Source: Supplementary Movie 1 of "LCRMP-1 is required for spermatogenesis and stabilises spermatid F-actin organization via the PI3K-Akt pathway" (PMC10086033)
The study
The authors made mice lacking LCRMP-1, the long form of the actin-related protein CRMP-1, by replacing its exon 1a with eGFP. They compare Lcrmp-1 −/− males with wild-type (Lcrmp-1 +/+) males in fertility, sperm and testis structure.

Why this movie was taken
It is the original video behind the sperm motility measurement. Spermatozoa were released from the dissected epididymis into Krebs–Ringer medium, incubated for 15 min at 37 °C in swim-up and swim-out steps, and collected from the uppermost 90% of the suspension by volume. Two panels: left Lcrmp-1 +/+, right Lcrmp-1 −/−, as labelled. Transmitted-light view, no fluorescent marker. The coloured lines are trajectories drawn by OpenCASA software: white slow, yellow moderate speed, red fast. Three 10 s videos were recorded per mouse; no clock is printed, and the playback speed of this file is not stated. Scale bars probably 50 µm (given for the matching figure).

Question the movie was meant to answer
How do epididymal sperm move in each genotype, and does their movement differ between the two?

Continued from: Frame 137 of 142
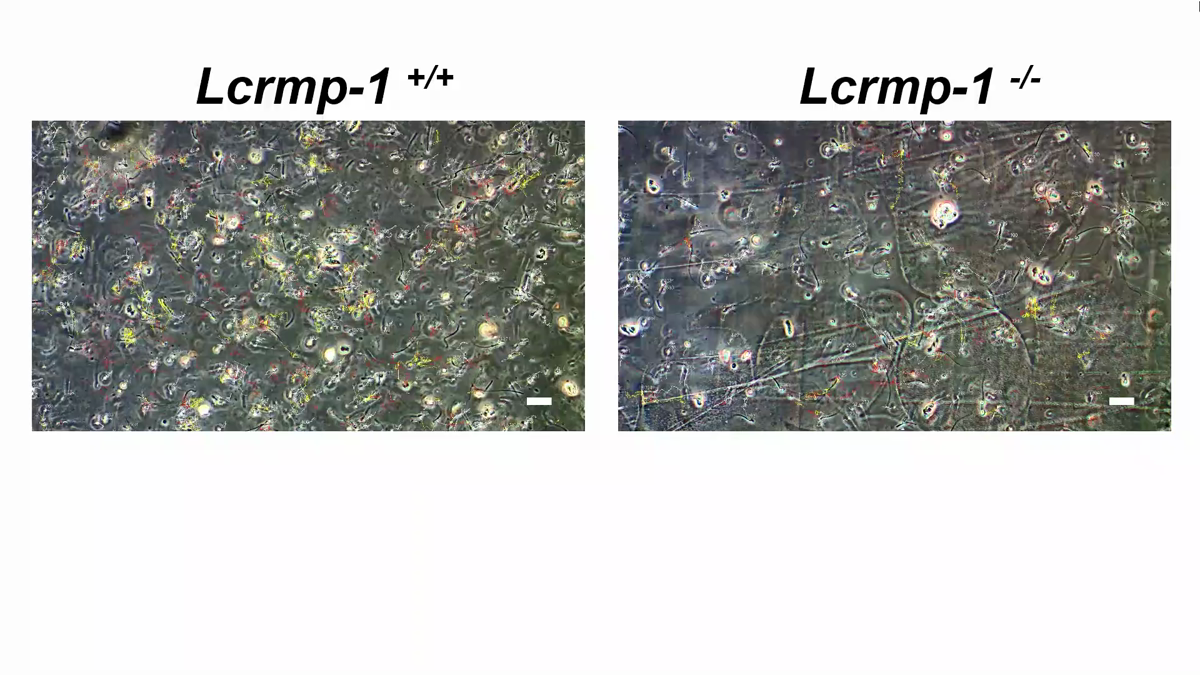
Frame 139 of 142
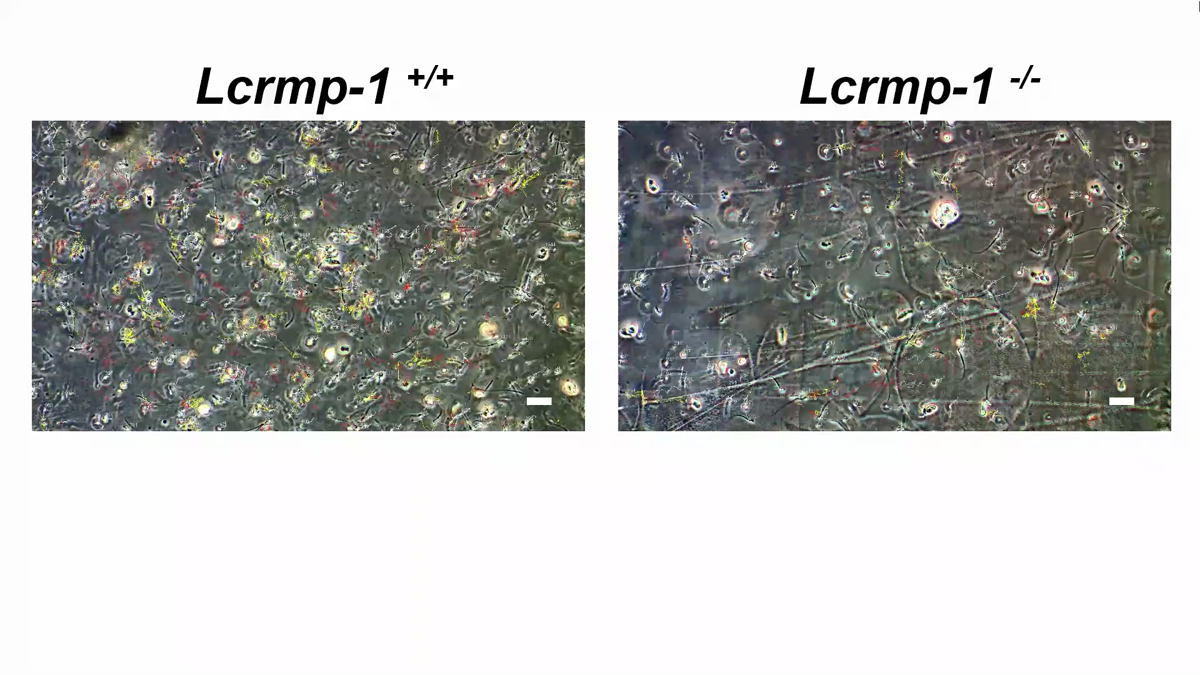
The knockout clip restarts at frame 138 and then holds. The sperm at the upper end of the straight track is back at its foot, the leftward swimmer is back on the right, and a few loose round or oval bodies shift about 15–25 µm, if the bar is 50 µm, against their slow drift, while the largest body, several other cells and the fibres stay put. The arrangement is that of frame 63, so the cells have been returned to an earlier moment and this is not movement. Between frames 138 and 139 only fine detail returns.

Each clip has now jumped twice, 83 frames apart in the wild type and 75 in the knockout, which gives the length of one pass. Within a pass the knockout picture did keep changing, so its many motionless cells were really motionless while a few others swam. Whether they are dead, stuck or inactive cannot be seen. Wild-type sperm continue their small changes.

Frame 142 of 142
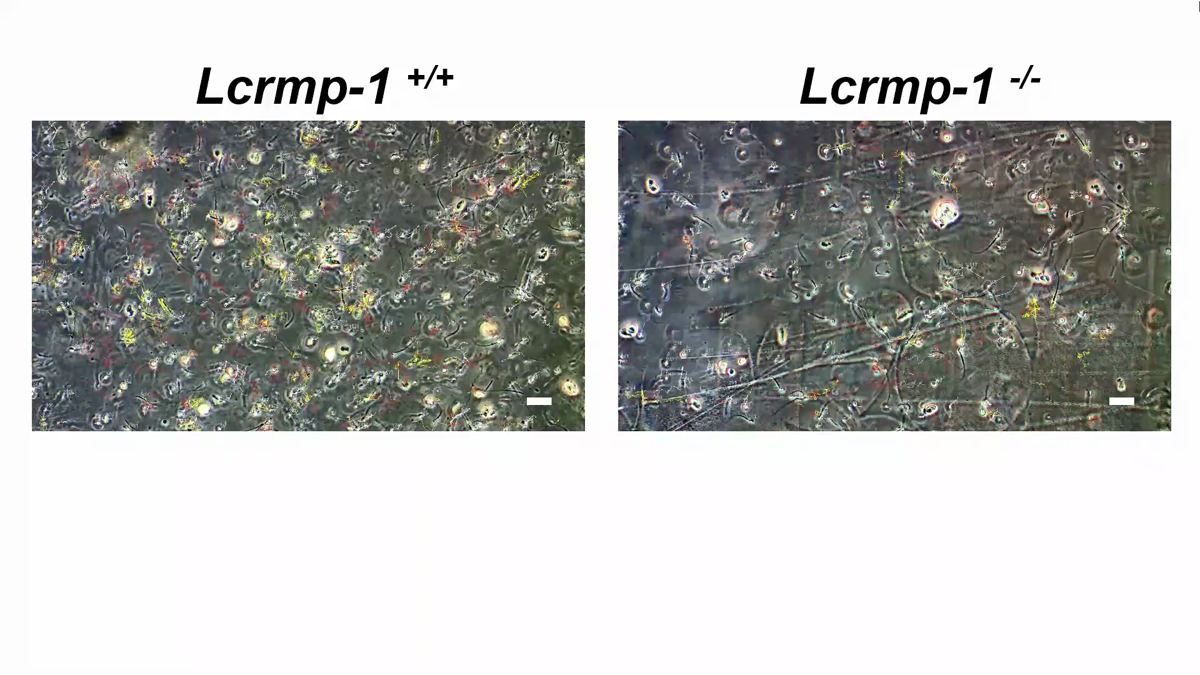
Wild-type sperm make only small changes over these last three steps, and knockout sperm show almost none because their clip is still nearly held after its restart. This final stillness therefore reports neither dynein failure nor a genotype difference.

The earlier frames are the better evidence. Sperm of both genotypes swam progressively: wild-type cells crossed the field with visibly bending tails, and knockout cells covered about 100 µm or more, so losing LCRMP-1 does not abolish motility. Many more wild-type sperm were seen swimming, and some were faster per frame than the knockout ones, but more wild-type cells were present to swim. Cells drifting slowly or held at the head explain part of what the tracks record, and crowding may break or swap others. Whether a smaller fraction of knockout sperm swims, or swims more slowly, needs the per-cell counts and speeds from all the videos.

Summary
Mature sperm swim when ATP-powered dynein slides the microtubules of the tail, and this movie shows both genotypes doing so. Wild-type sperm crowd the field; many swim in unrelated directions, and one advances with alternating tail bends in view (frames 3–17, again 86–97). Knockout sperm are sparser. Some swim too: one climbs about 110 µm along the straight upper-middle track (frames 64–119), a neighbour moves as far to the left, and another crosses more than 200 µm in the lower right (frames 69–117). Many cells in both fields stay put, probably stuck, dead or inactive.

Each clip is looped: the wild type restarts at frames 35 and 118, the knockout at 63 and 138, so later passes repeat the same sperm. The drawn tracks are a fixed record. Within a wild-type pass (frames 39–117) several loose round bodies drift roughly 25–35 µm the same way while others stay put, so slow flow past attached cells adds a little to the displacement. Swimmers go much farther and in many directions.

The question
The movie answers this partly. Losing LCRMP-1 does not abolish progressive swimming. In frames 69–117 about 80 wild-type and 31 knockout paths run fairly straight for more than 30 µm, and movement touches about a quarter of the wild-type field but only 6% of the knockout field. The wild type's greater number of cells could explain much of this. The median speed along these paths was about 4.6 µm per frame in the wild type and 3.1 in the knockout. That hints at slower knockout sperm, but the ranges overlap, shorter stretches sometimes gave equal values, crowding breaks paths, and it is unknown whether both clips play at the same rate. One field per genotype cannot give the motile fraction. Speeds and motile fractions per cell, across all mice, are needed.

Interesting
Round, tailless-looking bodies accompany sperm in both genotypes, including a large granular one in the knockout. They could be shed germ cells, epididymal cells or clumps. Their presence is fairly certain, their identity is not, and one field cannot link them to genotype. DNA staining with germ-cell and epithelial markers, plus counts per sperm, would test this.

Knockout sperm are sparser in this field. Fewer may be made or released, or fewer may have swum into the collected fluid; uneven sampling is equally possible. The difference here is clear, its cause unknown. Counting sperm before and after swim-up, with viability staining, would separate these.

Many tracks are compact tangles even in the wild type, where other sperm swim freely. Mouse sperm tethered at the base of the head spin about their anchor in other recordings (PMC4354980), and one knockout cell appears to pivot in this way (frames 68–128). Crowding, hyperactivation or tracking errors could contribute. Diluted sperm in albumin-coated chambers, filmed at high speed, would show whether freed cells progress and how often tails beat. Tracking the round bodies would allow drift to be subtracted.

